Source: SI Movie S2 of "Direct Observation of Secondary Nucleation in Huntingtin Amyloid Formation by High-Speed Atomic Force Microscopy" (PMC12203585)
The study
The authors use high-speed atomic force microscopy (HS-AFM), with bulk thioflavin T assays and electron microscopy, to study how purified huntingtin exon 1 protein (HttEx1, the fragment linked to Huntington's disease) forms amyloid fibrils in vitro, and what its flanking segments do.

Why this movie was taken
It tests protein lacking most of the N-terminal HttNT segment (ΔN15-Q44-HttEx1, 44 glutamines). Short preformed Q44-HttEx1 fibrils (seeds) were adsorbed on mica, then imaged in liquid containing 60 µM MBP-Q44-HttEx1 cleaved with trypsin to release the truncated protein. There are no cells and no fluorescent label: the image is surface topography, with brighter colours meaning greater height (the height scale for this movie is not given). Single panel; the printed clock runs from 0 to 3880 s, about 20 s per frame; scale bar 50 nm. Two red arrows, added by the authors, mark positions of interest.

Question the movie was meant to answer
What happens over time to a seed fibril, along its sides and at its ends, when the supplied protein lacks most of HttNT?

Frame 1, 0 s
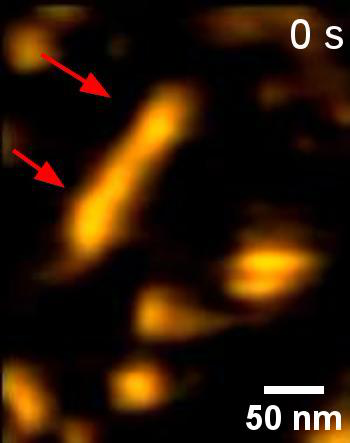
The long rod in this field is a seed, a short preformed Q44-HttEx1 amyloid fibril adsorbed on mica. In such fibrils, polyglutamine segments stack into a β-sheet core, while the flanking segments, HttNT and the proline-rich C-terminal region, lie outside it and probably form a softer coat. Fibrils elongate when soluble protein docks on a core end and takes up the β-fold. In other work, HttNT drives early HttEx1 self-association through amphipathic helices, and fibril sides can also catalyse new nucleation. The seed keeps its own HttNT, whereas most of this segment is missing from the protein that trypsin frees from MBP. The experiment therefore asks which growth routes need HttNT on the incoming molecule: end addition should depend mainly on polyglutamine templating, while nucleation on the sides might rely on HttNT contacts.

At 0 s the seed is a single, nearly straight fibril about 150–170 nm long, with uneven height along its axis and a low, faint extension at its lower end. Both arrows point to its left flank, where no branch or attached fibril is resolved. Shorter objects nearby, one with two parallel ridges, are probably other seeds, fragments or small aggregates. Tip broadening exaggerates their widths. This frame is the baseline, so growth cannot yet be judged.

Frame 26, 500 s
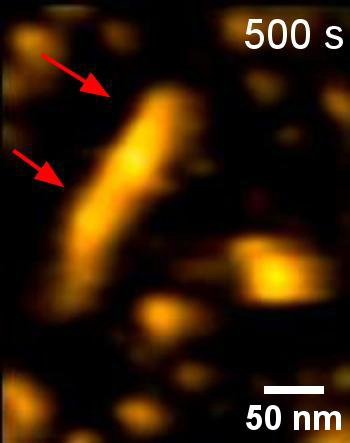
The seed is elongating from one end, which suggests that protein lacking most of HttNT can still add onto the exposed polyglutamine β-sheet core. Its lower tip advances roughly 30–50 nm, depending on whether the faint extension at 0 s is counted; that extension was probably the start of this low segment. Most of the gain is in place by about 360 s, and the tip then changes little to 500 s, so growth may be intermittent. The new segment stays lower than the seed body, perhaps because it has fewer laterally packed filaments. The upper end hardly moves, consistent with unequal fibril ends, although a blocked tip or contact with mica could also stop it.

No branch forms on the arrowed side. On the opposite flank, a small bump comes and goes near mid-length from about 340 s, and at 500 s it sits as a low shoulder below the tallest part of the body. This may be laterally bound protein or the end of a second filament lying against the seed, but it is still too small to tell. The neighbouring aggregate changes shape and shows streaks, probably because it is loosely attached and disturbed by the tip, so it is not evidence of growth.

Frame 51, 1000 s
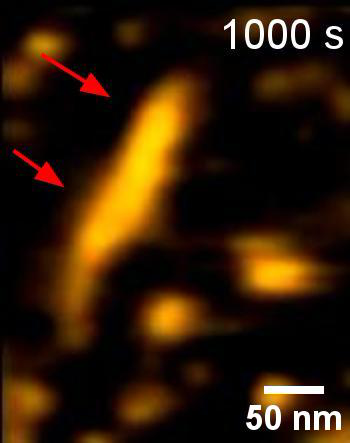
Growth continues at the lower end and now also along the side of the seed, where a second filament probably elongates flush against the first. On the flank opposite the arrows, a shoulder moves steadily toward the lower end by roughly 30-40 nm between about 540 and 1000 s, and near the level of the lower arrow the fibril becomes about 15 nm broader between 640 and 900 s. A nearby particle stays in place and the upper body broadens much less, so drift or a blunter tip does not explain this. The shoulder may be the growing end of a filament nucleated on the side, or of a shorter one already in the seed; either way it hugs its parent and does not project as a branch.

The lower tip gains about 15 nm by roughly 640 s, pauses until about 780 s, then gains a similar amount by 900 s, for a net advance of about 30 nm. At the usual β-strand spacing of about 0.48 nm, that is roughly 60 strand layers per filament. Pauses may reflect a misfolded molecule capping the end.

The upper end, still until about 840 s, is some 15 nm further out by 1000 s, so protein probably begins to add there too. No branch forms at either arrow; the haze beside the lower one is faint and unstable.

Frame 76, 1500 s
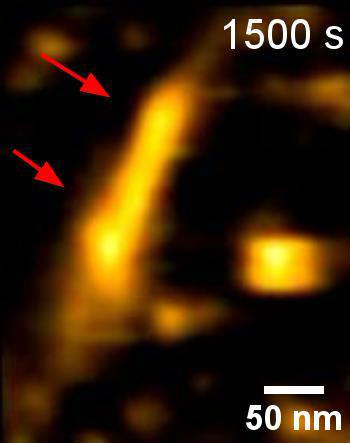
The seed now grows clearly from both ends, so protein lacking most of HttNT can use either end of the core as a template. The upper end extends rapidly from about 1000 to 1080 s, gaining some 20 nm as a tapering tip, then continues as a thin, low extension that by about 1340 s stands roughly 40-50 nm beyond the seed's original end. That end was therefore slow or paused, not permanently blocked. A rare docking event, or release of a misfolded cap, could have restarted it.

The lower tip gains about 20-25 nm by 1160 s, then mostly holds; by 1500 s it blurs toward a neighbouring deposit, so its exact end is uncertain. Behind it, the taller part of the fibril extends roughly 30-40 nm further down, filling in the flank opposite the arrows as the shoulder moves along it. This supports a second filament growing alongside the first and staying bundled, although movement of a loosely held segment could add to the width. The body also becomes taller: from about 980 s its crest rises relative to the background particles, and it stays higher when those particles look as bright as before. Stacked or laterally packed filaments would explain this.

No branch projects from either arrowed site.

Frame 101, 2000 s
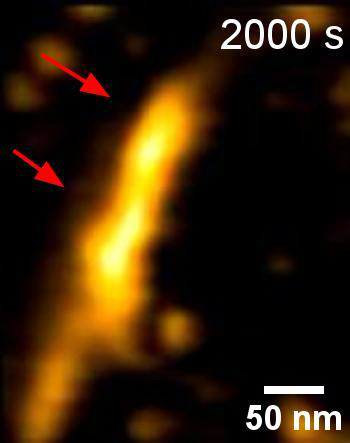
The lower end makes its largest advance so far, and the fibril seems to continue as two filaments that splay apart. The leading filament's tip is indistinct until 1580 s, but by 1660 s a continuous low rod passes through the spot where the deposit lay. It then lengthens more slowly and reaches the edge of the field by about 1920 s, so later growth there cannot be measured. The sudden gain of about 50 nm may combine templated addition with end-to-end joining of that deposit, or firmer attachment of a loose segment.

Behind it, the taller part extends about 30-40 nm and ends bluntly beside the leading filament, supporting the second-filament idea. The upper extension persists without a clear gain.

The neighbouring aggregate shrinks and is then lost between 1800 and 1820 s, most likely detached by the tip. The seed's crest near and below the lower arrow had already risen between about 1600 and 1800 s while the background particles kept their brightness, so the fibril probably gains height there, as added filaments would produce; rescaled contrast may add to the later brightening. Only low haze borders the arrowed flank, with no branch.

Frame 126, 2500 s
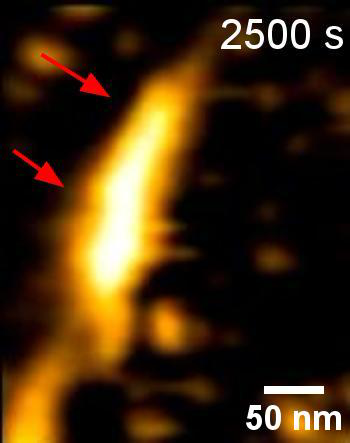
The second filament is now clearly separate: its end becomes a distinct prong that diverges from the leading filament, turning the blunt end seen at 2000 s into a fork. The prong is about 20-35 nm further out, clearest at 2340 s and again at 2500 s, so templated addition probably continues there, although bending of a loose tip may account for part of the gain. Its contacts with the round particle nearby, a bridge at 2120-2160 s and a broader merger at 2420 s, do not last, which argues against stable joining.

The fibril body also thickens by about 10 nm toward the lower arrow. The abrupt brightening at 2120 s affects background particles too, but the thickening remains when those particles are about as bright as they were before 2000 s, and the crest is higher as well. A filament packing laterally along the parent would fit; it remains flush with the side, and no branch projects. A shoulder on the opposite flank appears by 2340 s and breaks into streaks by 2500 s, suggesting loosely held protein.

Both outer tips now run out of measurable view.

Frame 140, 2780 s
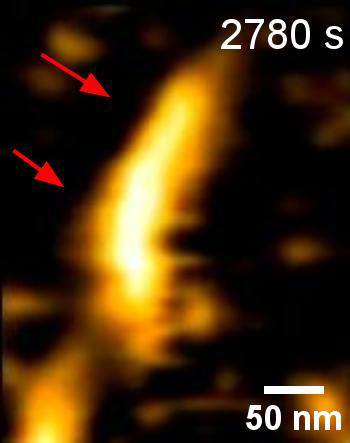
Neither filament makes a measurable advance over this interval. The whole field, background particles included, slides by about 20-25 nm, mostly at the end; once that is allowed for, the prong ends about where it did at 2500 s. Its outline varies between scans without net gain, so the second filament is probably paused again, perhaps capped by a misfolded molecule. The leading filament and upper extension still run out of measurable view.

The fibril also exchanges brief contacts with the round particle beside the prong: they look bridged at 2640 s, separate at 2680 s, touching along the flank at 2740 s and streaked at 2780 s. This suggests weakly held protein or a mobile prong, not a branch nucleating from the side. The flank opposite the arrows looks roughly 5-10 nm broader near the upper end from about 2740 s, possibly lateral packing, though a blunter tip could also do this.

The arrowed flank still carries only low haze. The arrows stay fixed as the fibril drifts, so the gap beside them is not a loss of protein.

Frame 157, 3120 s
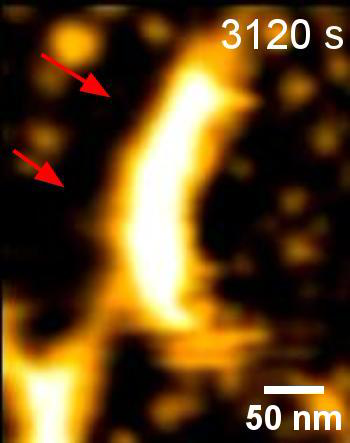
The second filament's free end remains mobile, and no sustained elongation can be measured from it. Its prong bends sideways under the round particle by 2900 s, reaching about 40 nm across, but loses this hook by 3000 s. At 3120 s it ends in a broad, streaked patch, and the particle is no longer separate. The tip is probably dragging a flexible end, perhaps with loosely bound protein.

The fibril body shifts about 10-15 nm away from the arrowed flank between 3060 and 3120 s, while nearby particles and the leading filament stay put. This suggests partial detachment from mica, and a thin link now joins body to leading filament. That filament shows a forked top, clear by about 2920 s; its outer arm runs to an edge deposit, so contact is as plausible as branching.

A sideways projection at the upper end appears as a blunt knob at 3020 s and shrinks to a spike by 3120 s, probably loose material. Background particles brighten too from 3100 s, so the body's brightness and width do not prove thickening. Neither arrowed site bears a branch.

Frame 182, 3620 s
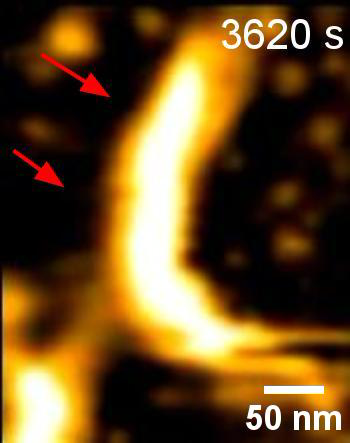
The second filament's lower end keeps bending and flicking, so most of its apparent lengthening is probably movement rather than templated growth. It curves away from the leading filament by 3200 s, when its tall part reaches roughly 30-40 nm further along the bend. It then tapers, splits and streaks from scan to scan. At 3620 s it ends in two thin parallel streaks running sideways, most likely a loose end dragged by the tip; two new filaments are a weaker explanation. Some addition could be hidden here, but it cannot be measured.

The arrowed flank shows its strongest protrusion so far: the body kinks near the lower arrow at 3280 s, and a wedge reaches out about 40-50 nm at 3360 and 3460 s. It is gone by 3540 s, and blurred surroundings suggest poorer tip tracking contributed. Transiently bound protein or local bending fits better than a stable side-nucleated fibril.

The link to the leading filament fades from about 3260 s, while the body is kinked, then reappears by 3500 s and persists to 3620 s, so the contact is probably weak and reversible. The upper end's side spike is lost by 3360 s, supporting loose material.

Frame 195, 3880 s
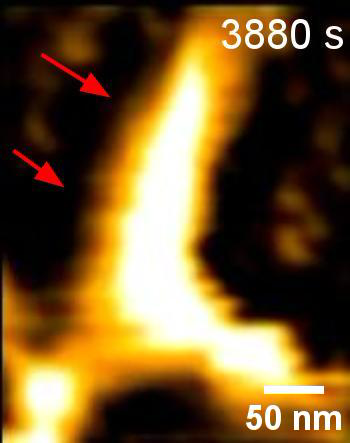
The second filament's bent lower end becomes steadier, but it shows no clear net growth. By 3780-3800 s the streaks give way to a tall, blunt arm that reaches roughly 50 nm beyond its earlier tall part. It then appears shorter at 3840 and 3880 s, so a loose end settling on mica explains this better than templated addition alone. The low link to the leading filament, thin at 3620 s, becomes broad by about 3780 s as the base of the body sits closer to that filament, consistent with reversible contact.

The fibril probably does not break: the gaps crossing it at 3700 and 3760 s lie along scan lines, continue as streaks beyond it and vanish by 3800 s. The lower body finishes about 20 nm broader, but blurred background particles suggest a blunter tip, so lateral packing in this last interval is unproven.

Neither arrowed site bears a lasting branch at the end. For this seed, protein lacking most of HttNT supported end elongation and probably growth of a second filament flush along the side, without a clear projecting branch; whether HttNT loss is the cause requires comparison with full-length protein.

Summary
HttEx1 fibrils grow when soluble protein docks on an exposed end and adopts the polyglutamine β-sheet fold. At 0 s the seed is a single, unbranched fibril about 150-170 nm long. Protein lacking most of HttNT extends its lower end by roughly 30-50 nm by 500 s and about 30 nm more by 1000 s, in steps and pauses. The upper end is nearly still until about 840 s, then extends, fastest around 1000-1080 s, to stand 40-50 nm further out by about 1340 s.

From about 540 s a shoulder moves down the flank opposite the arrows, and the fibril broadens by about 15 nm there between 640 and 900 s. The body later becomes taller and broader than the background particles can account for. Probably a second filament grows flush along the first. By 1660 s the leading filament passes through a deposit, perhaps joining it, and by about 1920 s it leaves the field; the second ends as a separate prong by 2500 s. After that, no net growth can be measured. The body shifts by 3120 s, probably partly detaching from mica, and the prong bends and flicks before settling as a blunt arm by 3800 s. Saturated contrast and probable tip blunting prevent late heights and widths from being measured.

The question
Partly answered. The ends grow: compare 0 with 1000 s for the lower end, and 500 with 1340 s for the upper. HttNT on the incoming protein is therefore largely dispensable for end elongation, in line with peptide work in which seeding was independent of flanking sequence (PMC10939245). The sides thicken, but neither arrowed side bears a lasting branch at 1000, 2500, 3120 or 3880 s; the wedge near the lower arrow at 3360-3460 s is gone by 3540 s. The fork at 2500 s is better explained by splaying filaments than by a projecting branch. Whether the second filament nucleated on the side or elongated from a shorter one already in the seed is unresolved. One seed without a full-length control cannot show that losing HttNT prevents branching, and rare nucleation could be missed.

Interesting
1. *Unequal, intermittent ends.* The lower end grows first and the upper end starts after about 14 min. This could mean structurally different ends, misfolded caps or mica contact. Stepping is moderately sure; its cause is unknown. Test: kymographs of many seeds at several protein concentrations and on different surfaces.

2. *Bundled, then splaying filaments.* The moving shoulder suggests lateral growth, yet the fork at 2500 s and the bent arm at 3880 s suggest weak lateral contacts. In other work, fibrils made without HttNT were thin and unbundled, and HttNT strengthened contacts between fibrils (PMC5135392), so new segments lacking it might splay more easily while the seed's own HttNT still holds filaments along its length. Bundling is likely; a role for HttNT is a guess, and tip force may drive the bending. Test: vary imaging force, compare full-length protein and count filaments by cryo-EM.

3. *Possible trimming of the seed.* Trypsin could also cut exposed HttNT on the seed, changing its sides as well as the incoming protein. This is not visible here and is speculative. Test: expose seeds to trypsin alone and analyse them by mass spectrometry, or add a trypsin inhibitor after cleavage and before imaging.

